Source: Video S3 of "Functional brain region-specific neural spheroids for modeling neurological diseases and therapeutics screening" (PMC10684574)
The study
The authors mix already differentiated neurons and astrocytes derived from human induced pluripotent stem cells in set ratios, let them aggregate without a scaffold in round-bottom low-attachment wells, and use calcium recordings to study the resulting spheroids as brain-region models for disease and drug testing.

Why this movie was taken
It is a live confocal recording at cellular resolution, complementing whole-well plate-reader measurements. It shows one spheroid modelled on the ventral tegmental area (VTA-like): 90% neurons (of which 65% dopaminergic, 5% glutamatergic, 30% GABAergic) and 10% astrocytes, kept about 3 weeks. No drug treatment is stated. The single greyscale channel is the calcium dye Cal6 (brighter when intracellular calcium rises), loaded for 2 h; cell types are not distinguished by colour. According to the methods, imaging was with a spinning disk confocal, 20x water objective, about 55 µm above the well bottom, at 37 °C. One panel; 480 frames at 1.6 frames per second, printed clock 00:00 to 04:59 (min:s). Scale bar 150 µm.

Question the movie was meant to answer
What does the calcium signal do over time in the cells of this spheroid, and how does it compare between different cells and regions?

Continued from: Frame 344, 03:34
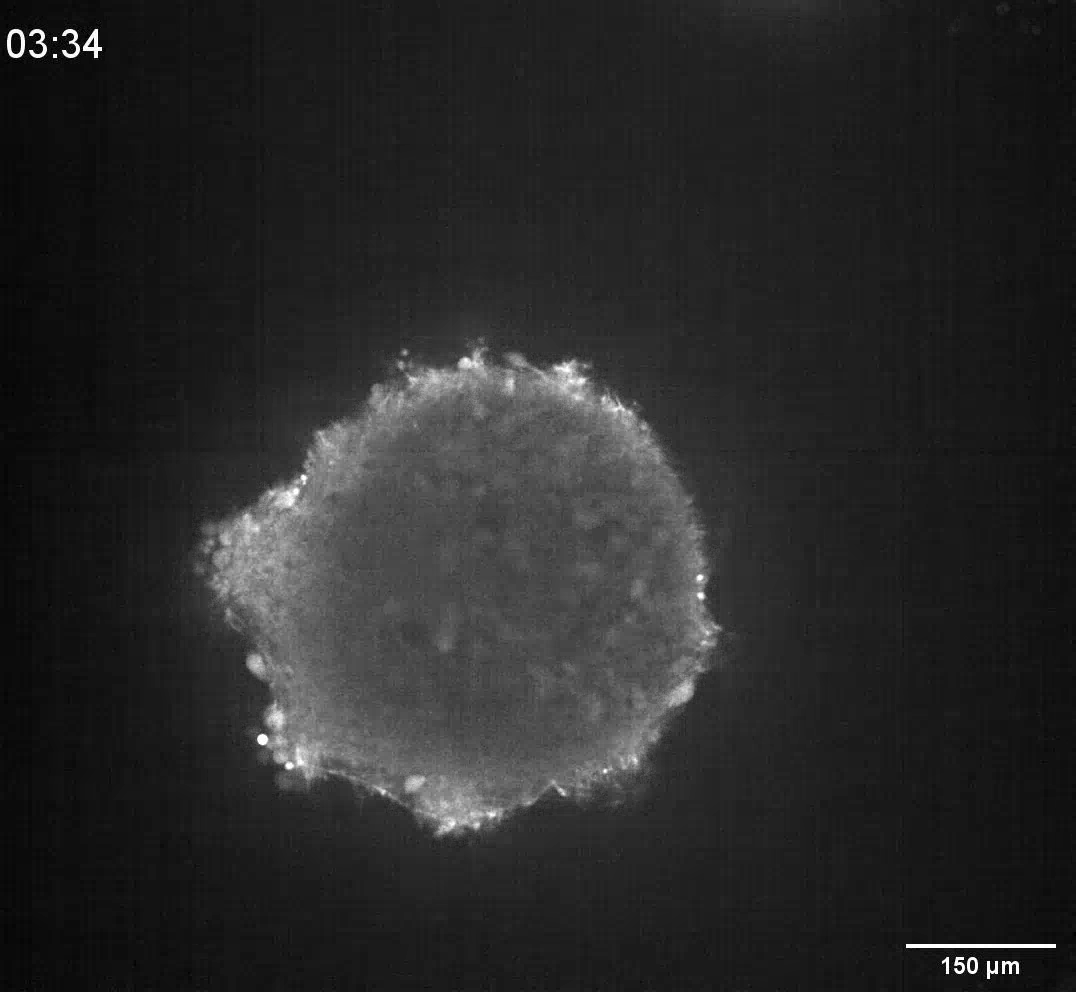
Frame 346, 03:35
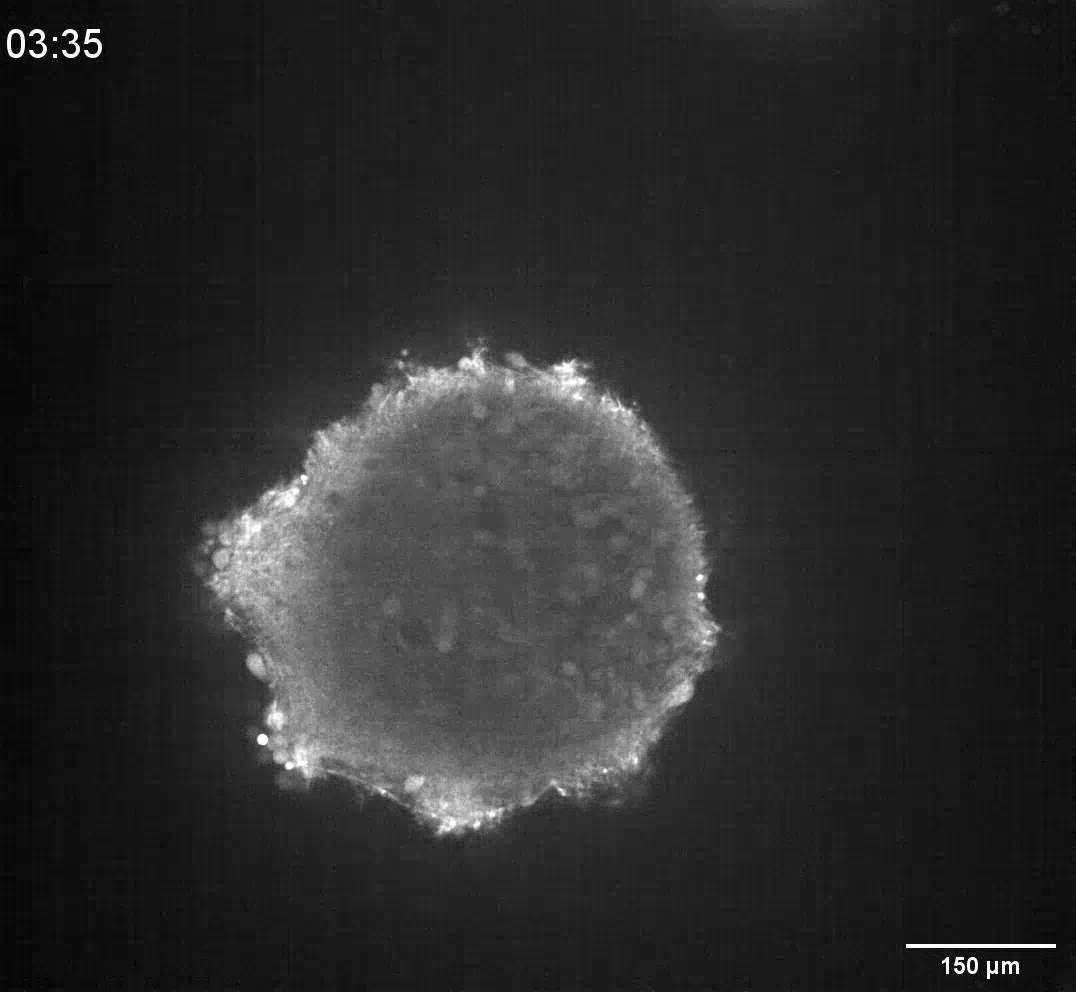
The fourth burst is still building, and calcium is now filling cell bodies as well as neurites. Over these 1.2 s, rim and bulge neurites gain about 30% of their full rise and the interior neuropil a little over 20%, so calcium entry still exceeds clearance after the fast recruitment.

Several interior somata emerge: one beneath the upper rim, a small one beside the elongated deep cell, and others in the cell-rich flank, including the early soma on its outer side. The elongated cell stays visible but gains little. The third burst showed much the same order, which suggests a partly reproducible sequence, with some neurons rising early and others recruited later or filling more slowly.

A dark area beside the elongated cell stands out more as its surroundings brighten, perhaps a poorly loaded or unresponsive cell.

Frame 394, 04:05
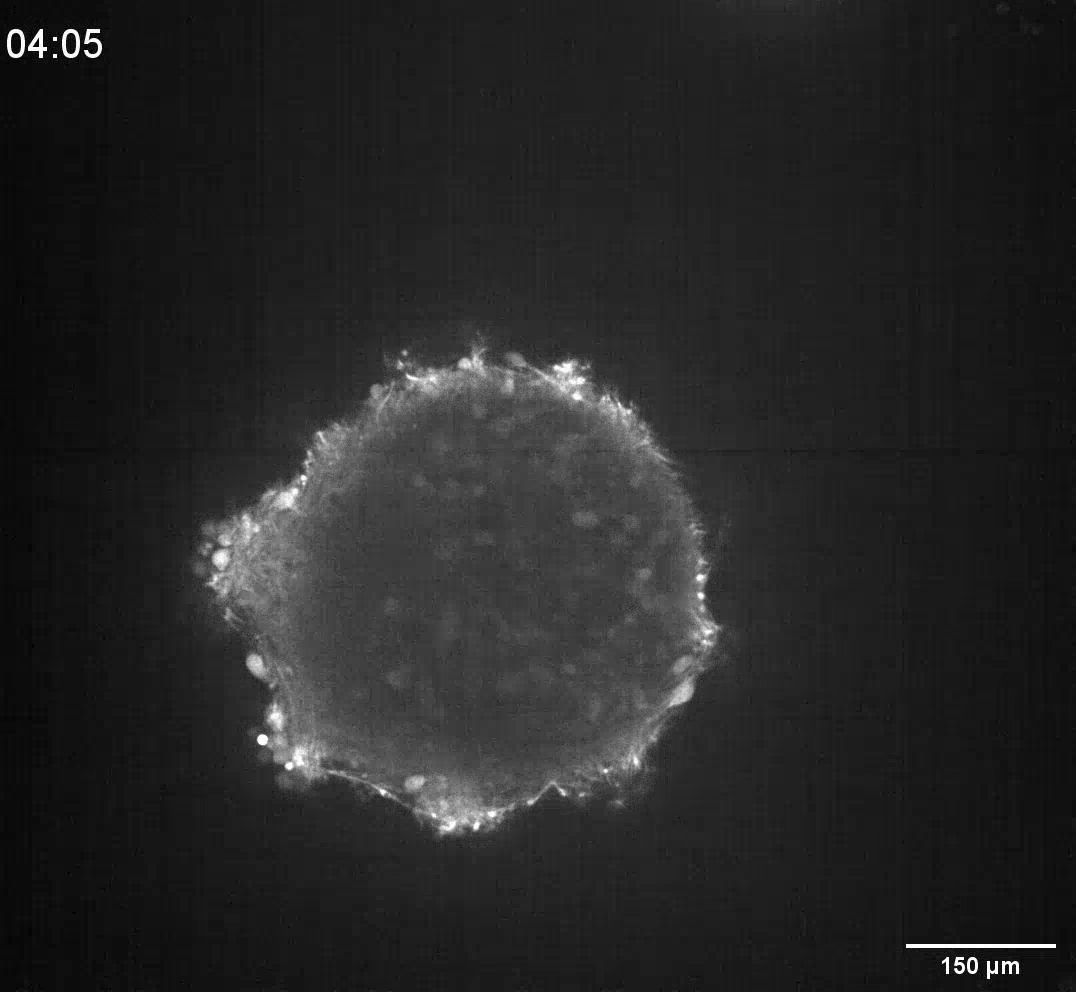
The fourth burst nearly breaks off and then recovers. Neurons hold calcium high until about 03:50, then rim, bulge and interior neuropil dip together by a quarter to a third of their rise near 03:55, climb back by about 03:59, and fall to half height near 04:04. The shared dip suggests that firing slackened network-wide before re-igniting, as if the brake that ends bursts briefly won and excitation recovered. Even so the burst lasts about 30 s, close to the 28–29 s of the others, so burst length varies less than recovery time.

The elongated deep cell falls after its first rise but gives a second transient peaking near 03:42, gone by about 03:46. Repeated bouts thus occur in all four bursts, here two rather than three. The crescent beside it is a separate structure that brightens early in the burst and then fades. A small soma beside the elongated cell stays up for much longer, so neighbours follow different time courses.

The rounded cell at the bulge's outer edge rises, dips and recovers with the network and falls about 3 s after the neurites, so it closely follows the burst. A cell on the cell-rich flank's lower rim also rises and dips, then falls about a second after them. Either could be a slower neuron; a responding astrocyte remains possible.

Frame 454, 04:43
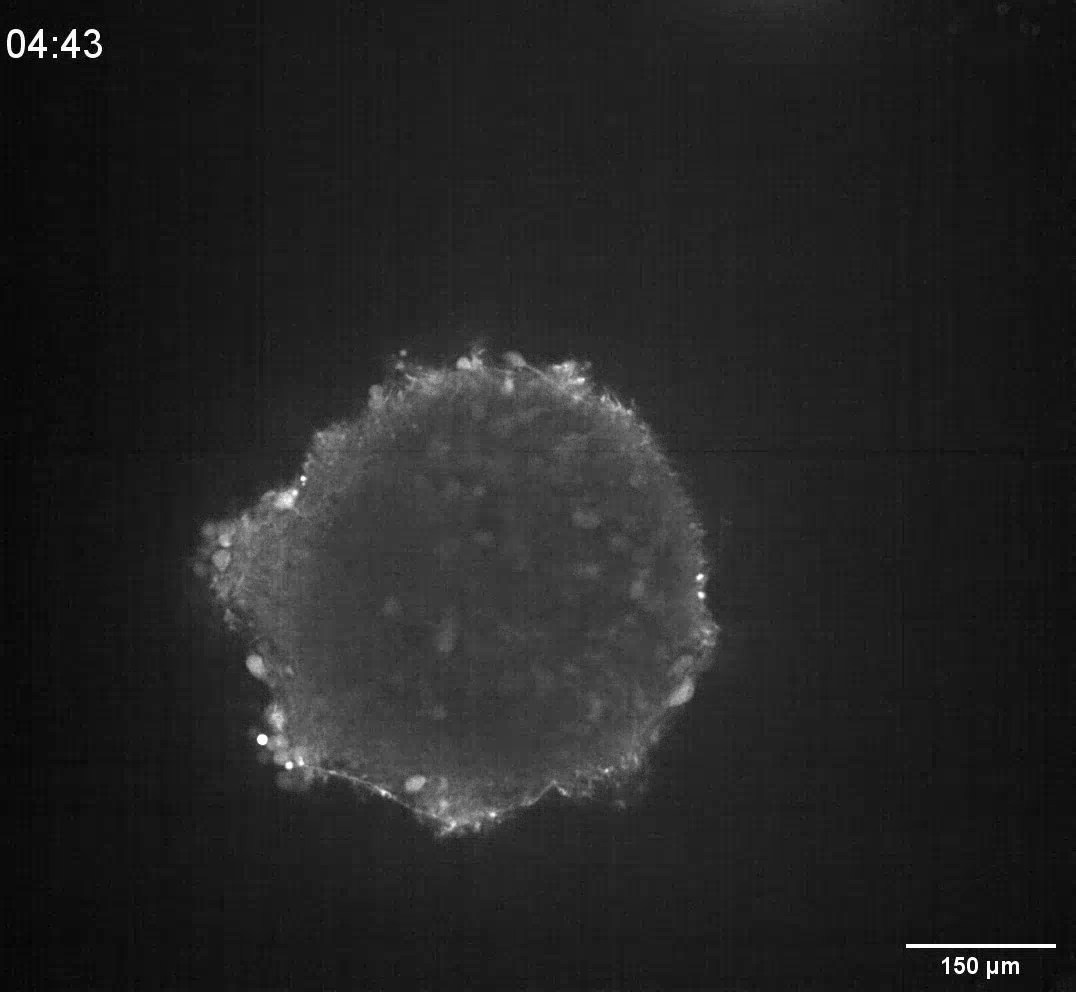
The network completes its fourth recovery and begins a weak shared rise. Neurons clear most of their calcium by about 04:24, and rim and bulge neurites stay low into the 04:30s. From about 04:36 rim, bulge and interior neuropil climb slowly together, reaching about 13% of a burst at 04:43. So gradual a climb, over several seconds, resembles the weak rise near 02:15 more than the abrupt burst onsets, although it comes about 70 s after the fourth onset, when a burst could be due. Partial recruitment is the likelier reading.

The elongated deep cell becomes distinct abruptly at 04:43, within one or two frames, on top of this slow rise. It sat at its resting contrast until then, so it follows early network excitation rather than building up to it visibly. A flank soma and one beneath the upper rim also rise.

The clearest soma in the cell-rich flank again cycles between bursts, peaking near 04:05, 04:11, 04:18, 04:25, 04:34 and 04:41, every 6–9 s. This regular return argues against a single delayed response to the burst and favours a cell with its own rhythm, silenced during network firing. The bulge's outer-edge cell has lost much of its signal by 04:11, as after the second burst, a repeatable burst-linked transient.

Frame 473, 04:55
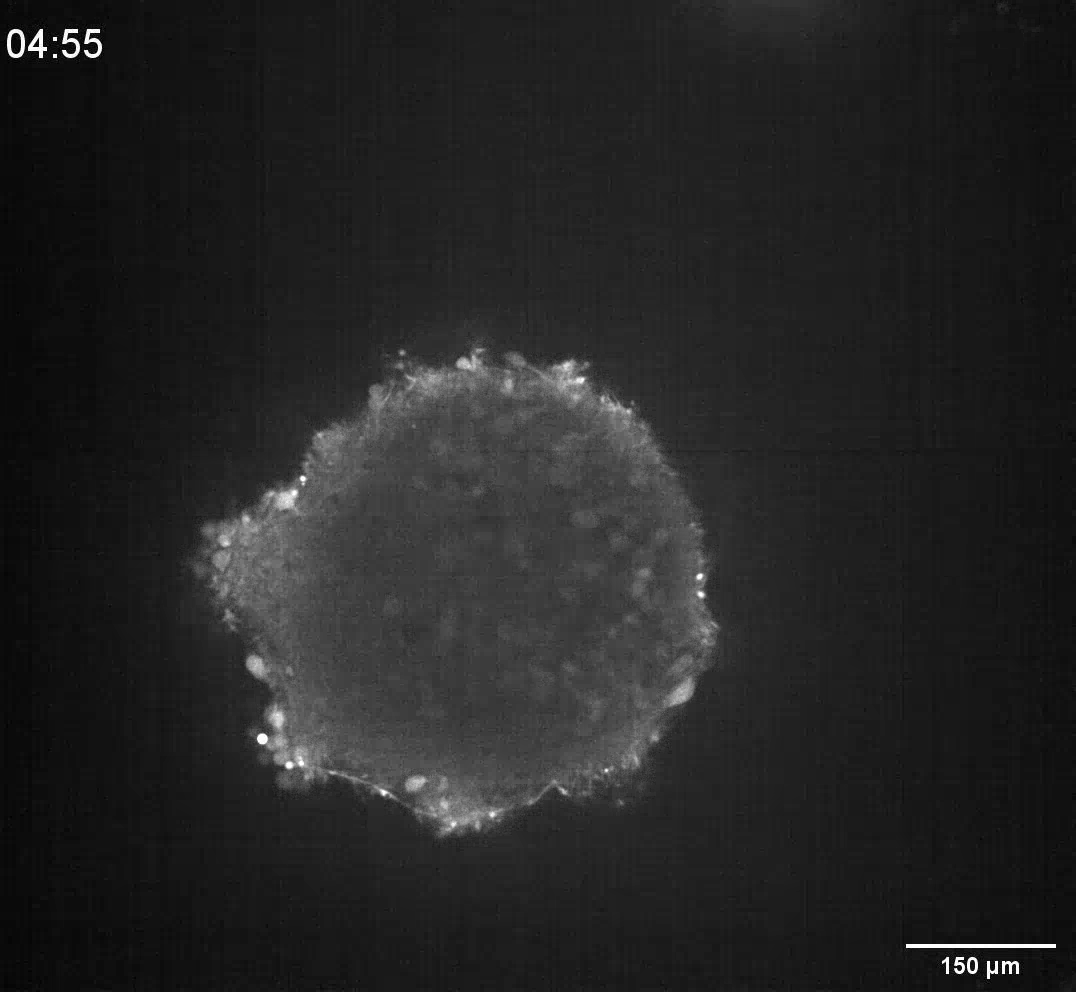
The weak shared rise fades without becoming a burst. Rim, bulge and interior neuropil hold at about 13% of a burst until about 04:46, then ease back to near baseline by about 04:51. This small excitation probably recruited too few cells, perhaps because transmitter stores or excitability had not yet recovered. A weak rise of this kind also came roughly 10–13 s before the second and third bursts.

The elongated deep cell peaks at 04:43, is fainter by 04:45 and is essentially lost by 04:55. It can therefore have a calcium rise without a full burst at once, which weakens its role as an early responder and argues against a pacemaker. Meanwhile, a soma group in the upper part of the cell-rich flank emerges around 04:45–04:48 and fades as the weak rise does, and a cell near that flank's outer side becomes more distinct from about 04:51, consistent with asynchronous local activity.

At 04:55 bulge and interior neuropil brighten together and faster than in the weak rise. This is probably the real fifth onset, about 81 s after the fourth and the longest wait so far, but a further rise is needed to confirm it.

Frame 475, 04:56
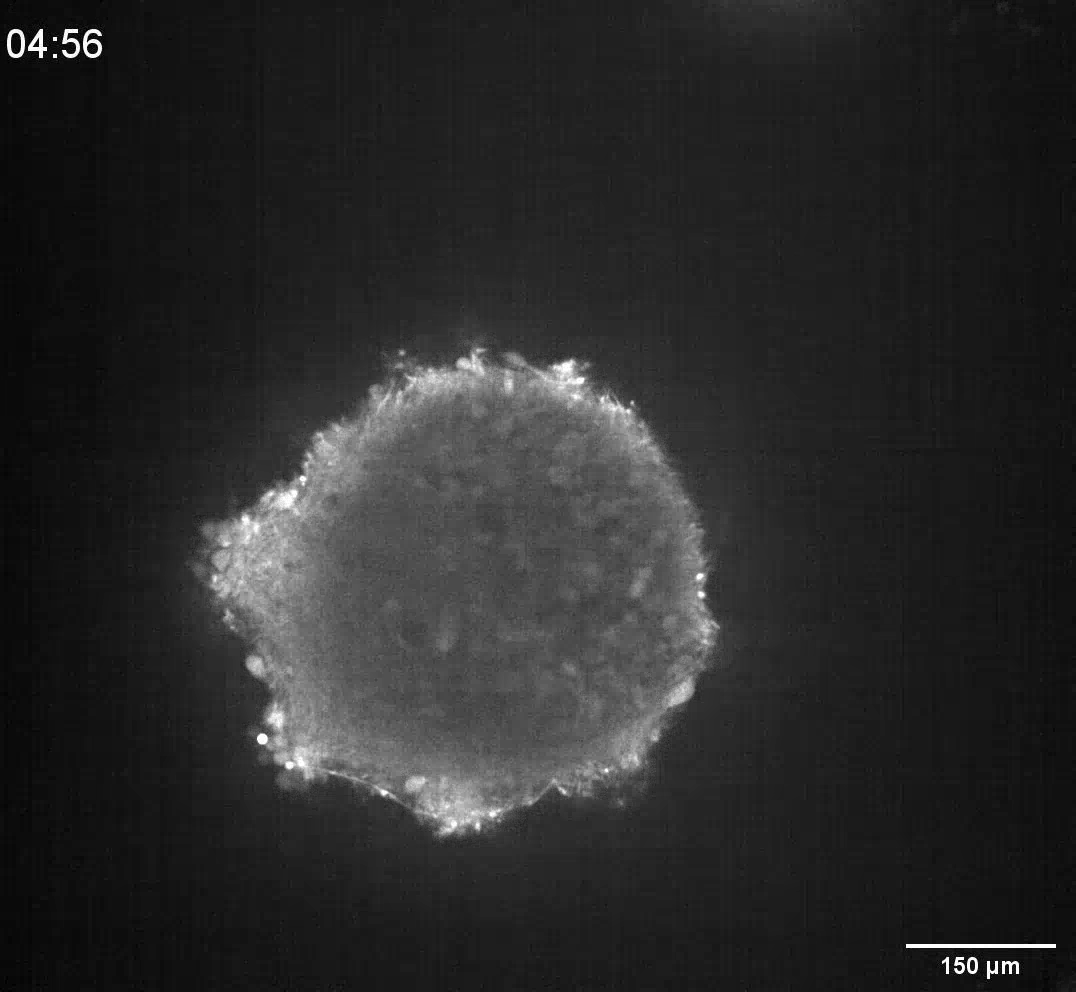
The fifth network burst is now confirmed, about 81 s after the fourth. Calcium climbs through rim and bulge neurites and the interior neuropil in both 0.6 s steps, continuing the slight rise at 04:55. Waits of about 70, 77, 65 and 81 s suggest that recovery makes the network ready but that chance local excitation probably sets the moment of ignition. Weak shared rises came 10–13 s before the second, third and fifth bursts, whereas the fourth, after the shortest wait, had none. Such partial events may be failed ignitions that delay the next burst, though four waits are too few to be sure.

The elongated deep cell is at most faint after the first step and becomes distinct only in the second, once neuropil calcium is already well up. Here it follows rather than leads, as in the first two bursts and unlike the third and fourth, so its place in the order is not fixed. An elongated soma on the outer side of the cell-rich flank stays distinct as its surroundings brighten, so its calcium probably rises too. The flank's clearest soma again drops in contrast, as at every earlier onset.

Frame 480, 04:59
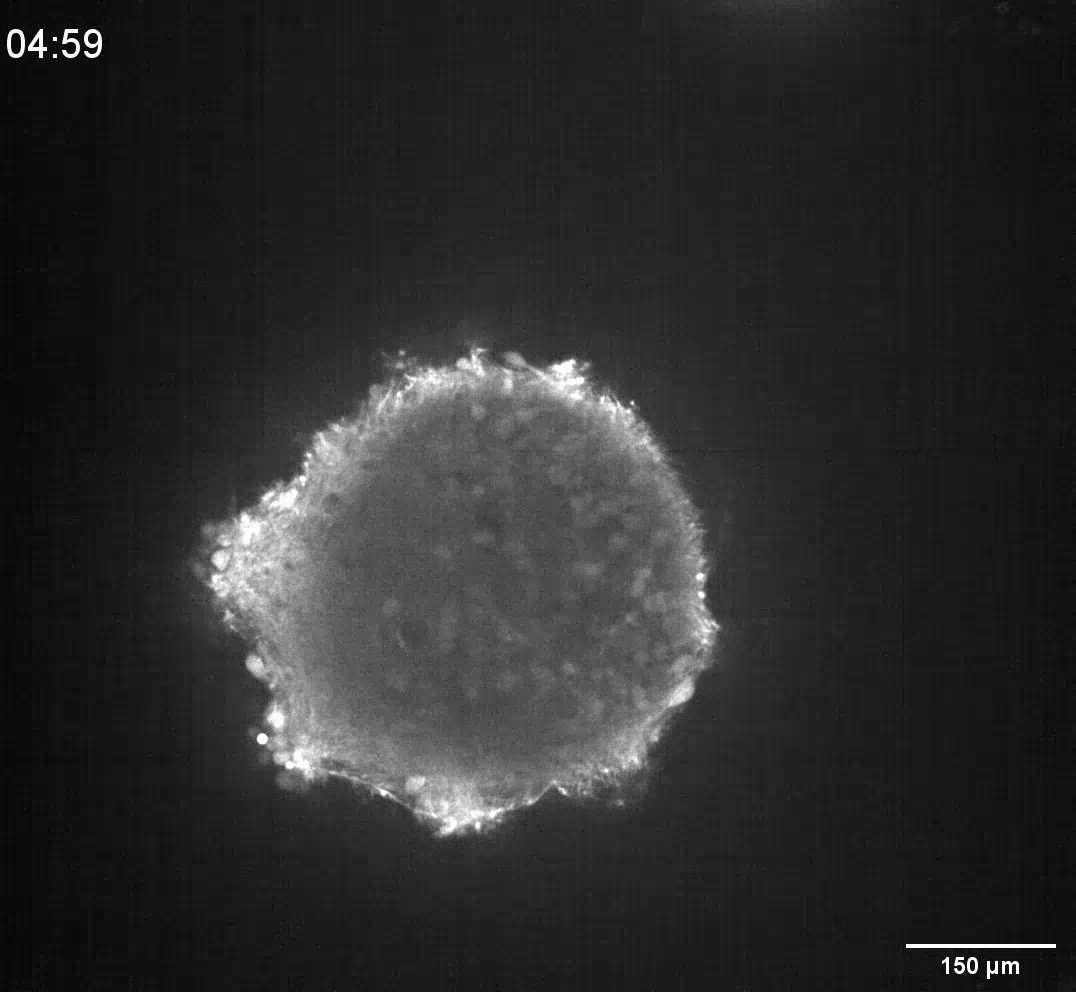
The fifth burst is still building as the recording ends, so its length and collapse are not captured. Calcium keeps climbing in rim and bulge neurites while interior neuropil soon levels off, showing that entry still exceeds clearance after fast recruitment.

Cell bodies repeat the staggered pattern of earlier bursts. The elongated deep cell is clearest around 04:56–04:57 and blurs into its surroundings by 04:59, whereas the small soma beside it, one beneath the upper rim and several in the cell-rich flank become distinct and stay so. Even after its late start, then, the elongated cell has a brief transient, perhaps from rapid spike adaptation, while neighbours fill later or more slowly.

The rounded cell at the bulge's outer edge starts rising with the burst itself and has gained about half by 04:58, without any resolved delay at its start. So prompt a response fits a neuron at least as well as an astrocyte, though its identity remains open. The dark area beside the elongated cell persists.

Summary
Neurons in this VTA-like spheroid alternate between shared bursts and long recoveries. At about 00:02, 01:12, 02:30, 03:33 and 04:55, Cal6 reports calcium rising through rim neurites and interior neuropil within one to two seconds. This is consistent with action potentials spreading through synapses and opening voltage-gated channels, although neither spikes nor synaptic drive was tested. In the first four bursts calcium stays high for 28–30 s at half height, so firing was probably sustained; the fourth dips by a quarter to a third near 03:55 and recovers. Calcium then falls together and keeps declining slowly, probably as pumps and exchangers clear the load. Waits between onsets vary: about 70, 77, 65 and 81 s. Weak shared rises, 6–14% of a burst, pass around 01:02, 02:15 and 04:45 without igniting at once. The fifth burst is still building when the movie ends.

Individual cells overlay their own timing. An elongated deep cell fires two or three brief bouts within each complete burst, some somata fill later, and the clearest flank soma cycles every 6–10 s for most of the time between bursts and pauses when the network fires.

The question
The movie answers this partly. The time course is clear: five network-wide rises, the first four collapsing after similar durations (compare 00:00 with 01:12, 02:30, 03:35 and 04:59). Cells clearly differ: the elongated deep cell responds in bouts (02:30, 03:42), several flank somata emerge as bursts build (03:35, 04:59), and the clearest flank soma is active in recoveries (00:36, 01:45, 04:11) but not early in bursts. Regional comparison is weaker. Rim and bulge neurites rise most, but better dye access and less scattering there could explain it. Bulge, rim and interior leave baseline in the same frames, so no leading region is resolved at 0.6 s per frame. Cell types cannot be assigned, and one plane may miss the initiators.

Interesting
1. Burst length stays at 28–30 s while waits range from 65 to 81 s. Firing may build its own brake, with chance excitation setting ignition; in models, adaptation alone can end network bursts (PMC5808224). The study's PFC-like spheroid, rich in glutamatergic neurons, instead peaks about every 4.6 s, so cell mix may shape the cycle. I am fairly confident in the pattern, with only four complete bursts, and unsure of the mechanism. Test with longer recordings alongside electrodes, blocking glutamate receptors, GABA-A receptors or calcium-activated potassium channels separately.

2. Weak shared rises precede three bursts by 10–13 s, but not the fourth, which had the shortest wait. They may be failed ignitions that postpone the next burst. The elongated deep cell joins only the last of them, and leads the neuropil in bursts three and four but follows in the others, so it is a participant rather than a pacemaker. The events are clear; their role is uncertain. Test with faster volumetric imaging and targeted stimulation or silencing.

3. The clearest flank soma loses contrast at every onset and its transients resume as bursts fade. It may be a rhythmically firing neuron that network activity inhibits or blocks by depolarisation; an astrocyte is less likely but not excluded. The antiphase pattern is convincing, the identity is not. The bulge's outer-edge cell instead rises with every burst and falls up to about 3 s later than the neurites. Test with cell-type-specific calcium reporters, patch recording, blocking GABA-A receptors, and blocking store release.

